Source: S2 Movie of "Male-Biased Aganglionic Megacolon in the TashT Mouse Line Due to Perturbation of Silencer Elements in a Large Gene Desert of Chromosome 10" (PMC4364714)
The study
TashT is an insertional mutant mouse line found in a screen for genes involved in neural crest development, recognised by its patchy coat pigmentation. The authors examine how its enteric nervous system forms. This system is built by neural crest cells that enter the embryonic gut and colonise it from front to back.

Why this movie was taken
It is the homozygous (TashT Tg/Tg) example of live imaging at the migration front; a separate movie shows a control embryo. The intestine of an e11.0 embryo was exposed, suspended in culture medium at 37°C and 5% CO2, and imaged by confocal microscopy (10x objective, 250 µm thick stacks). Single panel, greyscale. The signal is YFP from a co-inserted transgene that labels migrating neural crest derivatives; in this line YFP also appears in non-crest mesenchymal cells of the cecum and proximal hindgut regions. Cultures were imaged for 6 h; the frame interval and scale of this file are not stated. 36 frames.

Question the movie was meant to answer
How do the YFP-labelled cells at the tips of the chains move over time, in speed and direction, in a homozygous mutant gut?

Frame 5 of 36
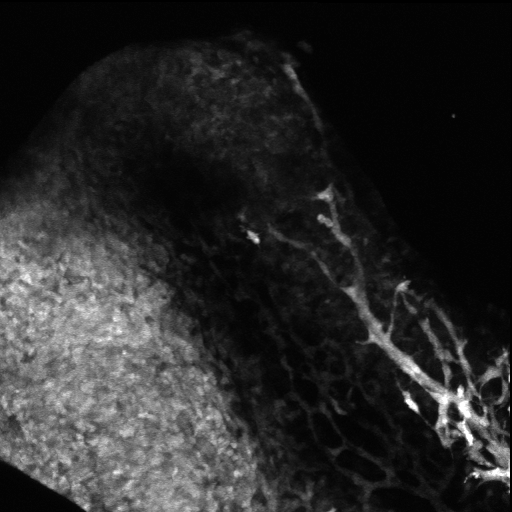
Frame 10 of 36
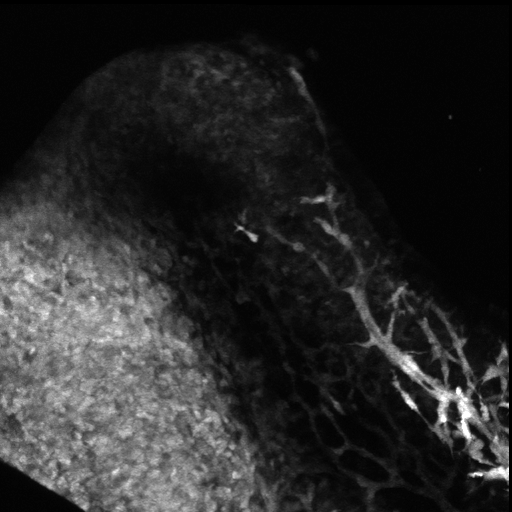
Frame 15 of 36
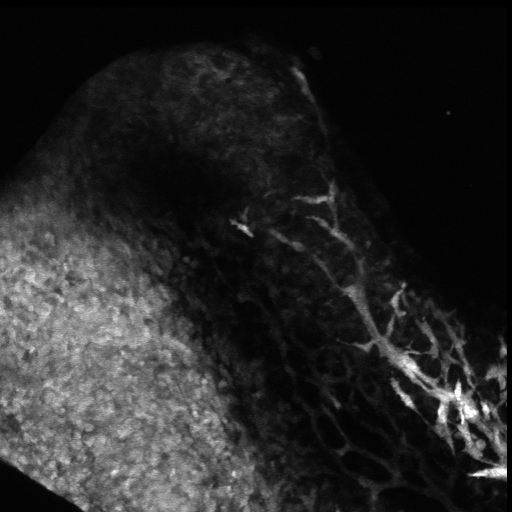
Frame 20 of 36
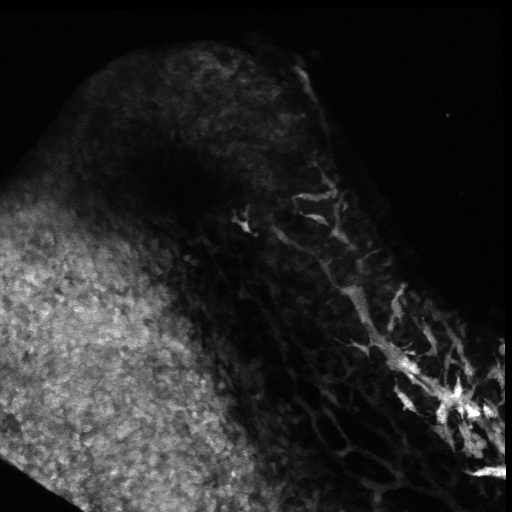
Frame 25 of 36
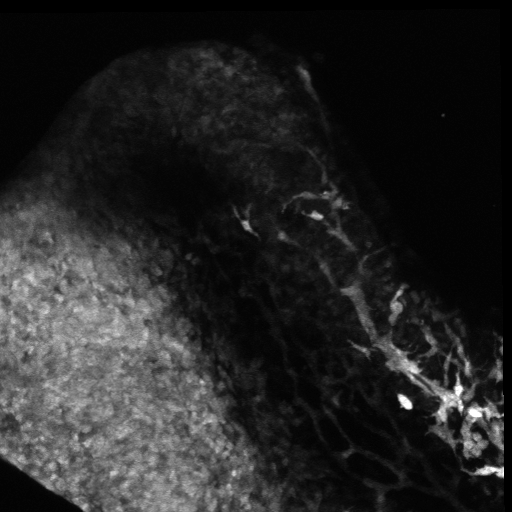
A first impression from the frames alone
The front stalls along one line and only one detached cell crosses it. Seen: two strand tips and the isolated cell lie at a similar level across the gut and stay near it for the whole movie while extending processes, many of them sideways. The only cell that clearly passes this level first loses its chain link. Established: a pause of the crest front near the cecum, and advance by separated cells that later rejoin strands, have been described in normal mouse gut. Inference: the low net speed may reflect a local boundary or cecal waiting stage rather than a general motility defect. A mutant front caught at an earlier stage than the control would then look slow without slower cells.

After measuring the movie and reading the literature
Mutant gut front barely moves; one cell escapes
In one mutant mouse embryo gut, four leading nerve-precursor positions barely move while one cell reaches past them, breaks free and travels on; the paper already plots these tracks, and the movie cannot tell a local barrier from generally slow cells.

What cannot be decided comes first. Separating a local barrier from generally slow cells needs mutant and control fronts matched by position, and these two movies are not matched.

Neural crest cells colonise the gut as branching chains. The first reader saw the mutant's chain tips stop at one level, with only a detached cell crossing it, and suggested a waiting stage.

The stall is real. Over 36 frames, 4 of 4 front positions ended 10-11 pixels from their start after wandering 30-40 pixels. The tissue drifts near the apex; correcting for it leaves -8 to +13 pixels of advance along the gut. One cell moved 83 pixels in 16 frames.

The order of events differs from the first account. The escaping cell's leading process was well past the level, and its body had moved about 20 pixels, while still linked. The link stays bright to frame 25 and falls to near background at frame 26. The cell was no faster after release: 6.3 pixels per frame linked, 4.8 free. Being detached is not sufficient either: the isolated cell barely advanced.

On the line itself the evidence is split. For it, the four positions fall within 27 pixels, and the node from which the cell left waited there through frames 1-17. Against it, 2 of 2 objects followed further back, about 120 and 225 pixels behind, also failed to advance. Both round up, so poor health may explain them. The background shows no sharp edge.

In the control gut, 2 of 5 tracked cells moved far and 2 hardly moved; tissue drift there was up to about 10 pixels. Its left leader slowed near the bright cecal margin, one cell at a different place.

The likeliest reading, about 60%, is variable, low-advance front behaviour in a slow gut chosen for severity. In normal E12.5 colon, cells nearest the front also advance little on average (PMC4101823). A local hold (20%) and culture decline (20%) remain possible. Genotype as the cause is untested here.

The paper already holds the main content. S4 Fig draws one long and several short tracks on what looks like this gut, Fig 2c plots the lower speed, and the text raises and dismisses the position difference. S5 Fig finds no significant change in cell death or proliferation in fixed e12.5 gut, which does not test culture health. What remains undescribed is one cell's sequence of reaching, crossing, then separating.

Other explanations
1. Local boundary or pre-cecal waiting stage, about 20%. For: four positions within 27 px; the node waits through frames 1-17; sideways processes; integrin-null crest cells migrate poorly at the cecum entry (PMC5131347). Against: 2 of 2 objects behind the line stall too; once moving, the cell keeps 6-7 px/frame through frames 20-26; no sharp background edge (medians 19 to 11). In the control the left lead cell slows near the bright cecal margin (about 4 px/frame in frames 4-22, about 1 in frames 22-34), 1 cell at a different place.
2. Culture decline or phototoxicity, about 20%, may add to either. For: right-hand chains fragment; the cell at (403,404) is round from frame 30 to 36 without dividing, and the right-hand tip rounds from about frame 21. Against: one cell migrates well to the end. The control also has rounded cells, one probably dividing. S5 Fig shows no significant change in death or proliferation at e12.5 in fixed gut, which does not test this culture.
3. Drift hiding advance: not the cause in the mutant. In the control, cumulative tissue drift is up to about 10 px, against leader shifts of 88 and 52 px, so these are real but slightly inexact.
4. Position mismatch of mutant and control: real and stated by the authors; overlaps rival 1.

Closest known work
NEAREST: PMC4364714 (source, opened): same gut and tracks plotted, slow speed and position confound stated. Not described: shared level, and order of reaching, crossing and separating.
PMC4101823 (opened): normal E12.5 colon front cells advance little on average, leapfrog, and become transiently solitary; solitary cells fit a random walk, none advanced over 20 um/h. Same: stayers, solitary cells. Differs: stage, region, genotype; here 1 freed cell kept moving for about 10 frames, below that paper's 2 h minimum if frames are 10 min.
PMC3725693 (opened, review): cells detach from chains and form new ones; isolated cells cross the mesentery at e11. Same class of event.
PMC5131347 (opened): integrin-null crest cells have a defect at the cecum entry. Different mutant.
PMC4757826, PMC3928993, PMC4434818 (opened): no cecal pause in the passages searched.
Druckenbrod and Epstein 2005 was seen only as a citation, so the classic pause claim is a lead, not checked.
Left as new: only the sequence of one cell crossing while still linked, n=1.

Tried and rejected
My first draft said the escaping cell passed the level without pausing; a check shows its node sat there through frames 1-17, so that claim is withdrawn and the verdict moved from not supported to cannot tell. Tile-wise flow and single-step control registration (direct values) were unreliable and not used. The background profile gave no sharp edge. Round-object detection is crude. No absolute speeds, since no scale is stated; 10 min per frame is inferred from 36 frames in 6 h. Tracks were not repeated by a second observer. Eight searches found no open primary report of the cecal pause.

